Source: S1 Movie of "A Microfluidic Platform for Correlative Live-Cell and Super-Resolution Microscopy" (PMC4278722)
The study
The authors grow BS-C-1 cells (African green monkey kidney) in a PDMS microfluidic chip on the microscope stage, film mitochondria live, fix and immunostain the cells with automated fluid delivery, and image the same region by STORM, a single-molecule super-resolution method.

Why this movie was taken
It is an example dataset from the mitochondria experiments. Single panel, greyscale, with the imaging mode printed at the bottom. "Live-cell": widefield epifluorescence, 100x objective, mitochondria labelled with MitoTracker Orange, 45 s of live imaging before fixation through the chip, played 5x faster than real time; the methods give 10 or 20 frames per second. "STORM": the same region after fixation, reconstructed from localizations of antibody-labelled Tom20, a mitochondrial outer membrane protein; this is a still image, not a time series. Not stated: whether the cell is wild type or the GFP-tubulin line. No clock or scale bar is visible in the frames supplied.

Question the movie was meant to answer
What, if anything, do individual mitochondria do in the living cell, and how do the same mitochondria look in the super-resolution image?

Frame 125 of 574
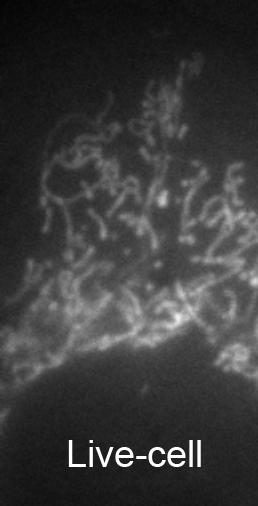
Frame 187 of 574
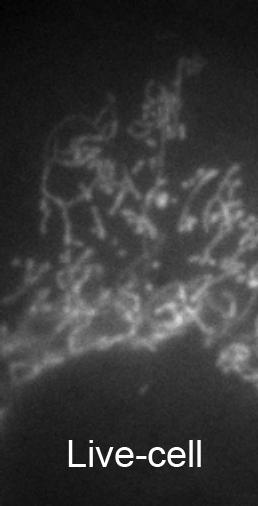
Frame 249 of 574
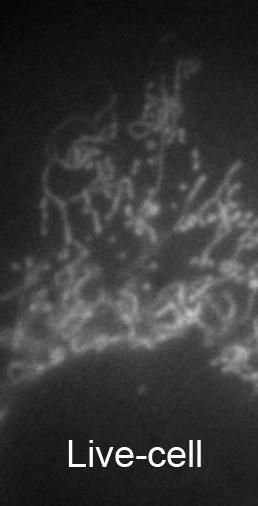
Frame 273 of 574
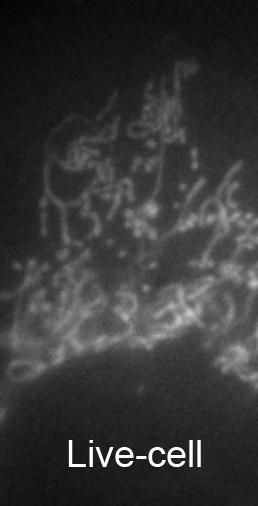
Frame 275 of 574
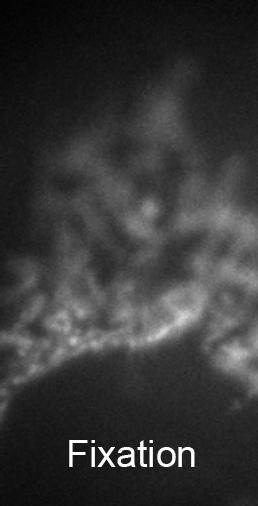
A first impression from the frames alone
A Tom20-positive strand with an end bulb may be left behind as the central tubule's nuclear-side tail retracts. Seen: the tail of the central tubule reaches toward the nucleus until about frame 139 and is drawn in by about frame 153, after which only faint vertical strands are visible there. A small round mitochondrion next to the perinuclear group becomes distinct near frame 112, before the retraction, and its position matches the bulb in STORM. In STORM a very thin, straight strand joins the cluster to that bulb. Inference: the bulk of the tail withdrew while its membrane stayed anchored through the bulb, leaving a nanotube. That is a different origin from a motor pulling a new tubule outward, and here the tether points toward the nucleus.

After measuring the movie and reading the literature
Thin mitochondrial strand began before the tail retracted
In one cell, a hair-thin strand ending in a small round bulb joins a mitochondrial cluster towards the nucleus, but the bulb and the strand's upper part are already visible before a nearby mitochondrial tail pulls back, so that tail probably did not leave the strand behind.

The first reader proposed that a thin Tom20-positive strand with an end bulb was left behind when the central mitochondrial tubule drew in its nuclear-side tail. This is one strand in one cell. The structures exist; the proposed order of events does not fit, although the live evidence is incomplete.

First, what I could not settle. Before the tail moves, the strand's lower half, nearest the bulb, exceeds the strongest of 61 control values in only 2 of 8 time windows, and it becomes clearer afterwards. Around frames 225-240 it is lost before returning. So I cannot show that the live line always reached the bulb, or that it is without doubt the strand later fixed. Live super-resolution would be needed.

What is seen: in STORM a strand about 3.4 µm long and roughly 0.2 µm wide or less runs from the central cluster towards the nucleus and ends in a small bulb (scale inferred). The tail really shortens, by about 0.8 µm in 2.5 seconds between frames 139 and 154. But the bulb is already in place at frame 4, and the strand's upper half exceeds every control in all five windows from frame 55 to 140, at least 13 seconds before the tail retracts; it is not detected in the three windows before that.

The geometry also disagrees. The tail lies about 10 pixels to the right of the strand and does not point at the bulb. Part of the apparent tail is a separate out-of-focus tubule crossing the gap, sharp in frame 292. The strand leaves the cluster beside the shortened tail, not from its tip.

My reading, an inference at about 60%, is a thin tubule already running from the cluster towards a nearly stationary small mitochondrion, with the tail's withdrawal a separate event. The main rival is that the strand grew from the cluster to the waiting bulb during the movie. A smaller one is that the left lobe's slight shortening lengthened an existing tether. Cause and mechanism are untested.

No other movie can test this. The paper does not describe the strand in what I read, and its Fig 4 enlargement of what appears to be this cell stops at about the strand's edge. The nearest work I opened shows thin mitochondrial tubules protruding, tethering, detaching and retracting in COS-7 cells; others show motor-driven tubulation and nanotunnels. This is an ordinary example of a known structure.

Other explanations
1. Strand extended from the cluster to a waiting, stationary bulb during the movie: about 0.17. For: upper segment detected from frame 55, lower segment clearly only at about 153-206. Against: faint lower peaks at the same x earlier; falling background alone could improve visibility; no moving tip was isolated.
2. Residue of the central tail's retraction (first reader): about 0.07. For: same gap; the lower line is clearer after the event. Against: upper strand and bulb come first; axis differs; the tail tip was never seen nearer than about 3 µm to the bulb.
3. Residue or lengthening from the left lobe's shortening in frames 1-50 (lobe tip y about 243 to 237): about 0.08. For: the strand leaves that side, and its upper part is first detected as the lobe shortens. Against: shortening of about 0.5 µm against a 3.4 µm strand, so it could only lengthen an existing one.
4. New strand or re-formation at frames 225-260: about 0.06. For: lower line lost at 225-240 and a line moves from x about 137 to 145 at y 264-269. Against: it returns to the same course; a swinging strand or movement of the oblique tubule would do.
5. Fixation artefact, about 0.02: a matching line is live at frames 257-273 (prominence 7.9 upper, 3.8 lower), though contrast rises after fixation (9.1, 8.9).
Overlap of separate objects in projection cannot be excluded.

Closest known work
Nearest: PMC10998583 (opened): COS-7 cells with an outer-membrane marker; thin tail-like tubules protrude from a bulkier mitochondrial body, then disconnect or retract; the shape is compared to a sphere tethered by a thin tubule. Same: thin outer-membrane-positive tubule on a bulkier body, in another monkey kidney line. Differs: formation was filmed and attributed to pulling force; here formation is not seen.
PMC7478960 (opened): KIF5B-driven dynamic tubulation in COS-7 with Tom20-GFP; thin tubules extend and retract, 80-350 nm wide. Same: width range and marker protein. Differs: live super-resolution, moving tips; here the end is almost fixed in place.
PMC6513570 (opened): nanotunnels in human muscle by volume EM, free-ended or joining two mitochondria. Same: thin double-ended connection. Differs: fixed tissue.
Left as new: nothing firm; only one further example, in BS-C-1 cells, by live imaging followed by STORM.

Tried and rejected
The simple ridge score was biased by sloping background, and two of its three controls landed on a real mitochondrion and the speck over the nucleus. Gaussian plus quadratic fits hit or neared the width limit in many windows, so they are no longer the main evidence. The replacement is local-peak prominence with bootstrap, odd/even frames and 61 control values; none of these controls sits on a slope as steep as the strand's. Tracking of the neighbouring dot failed after frame 25 and of the bulb after about 212. Drift was only about 2-3 px over the live movie.

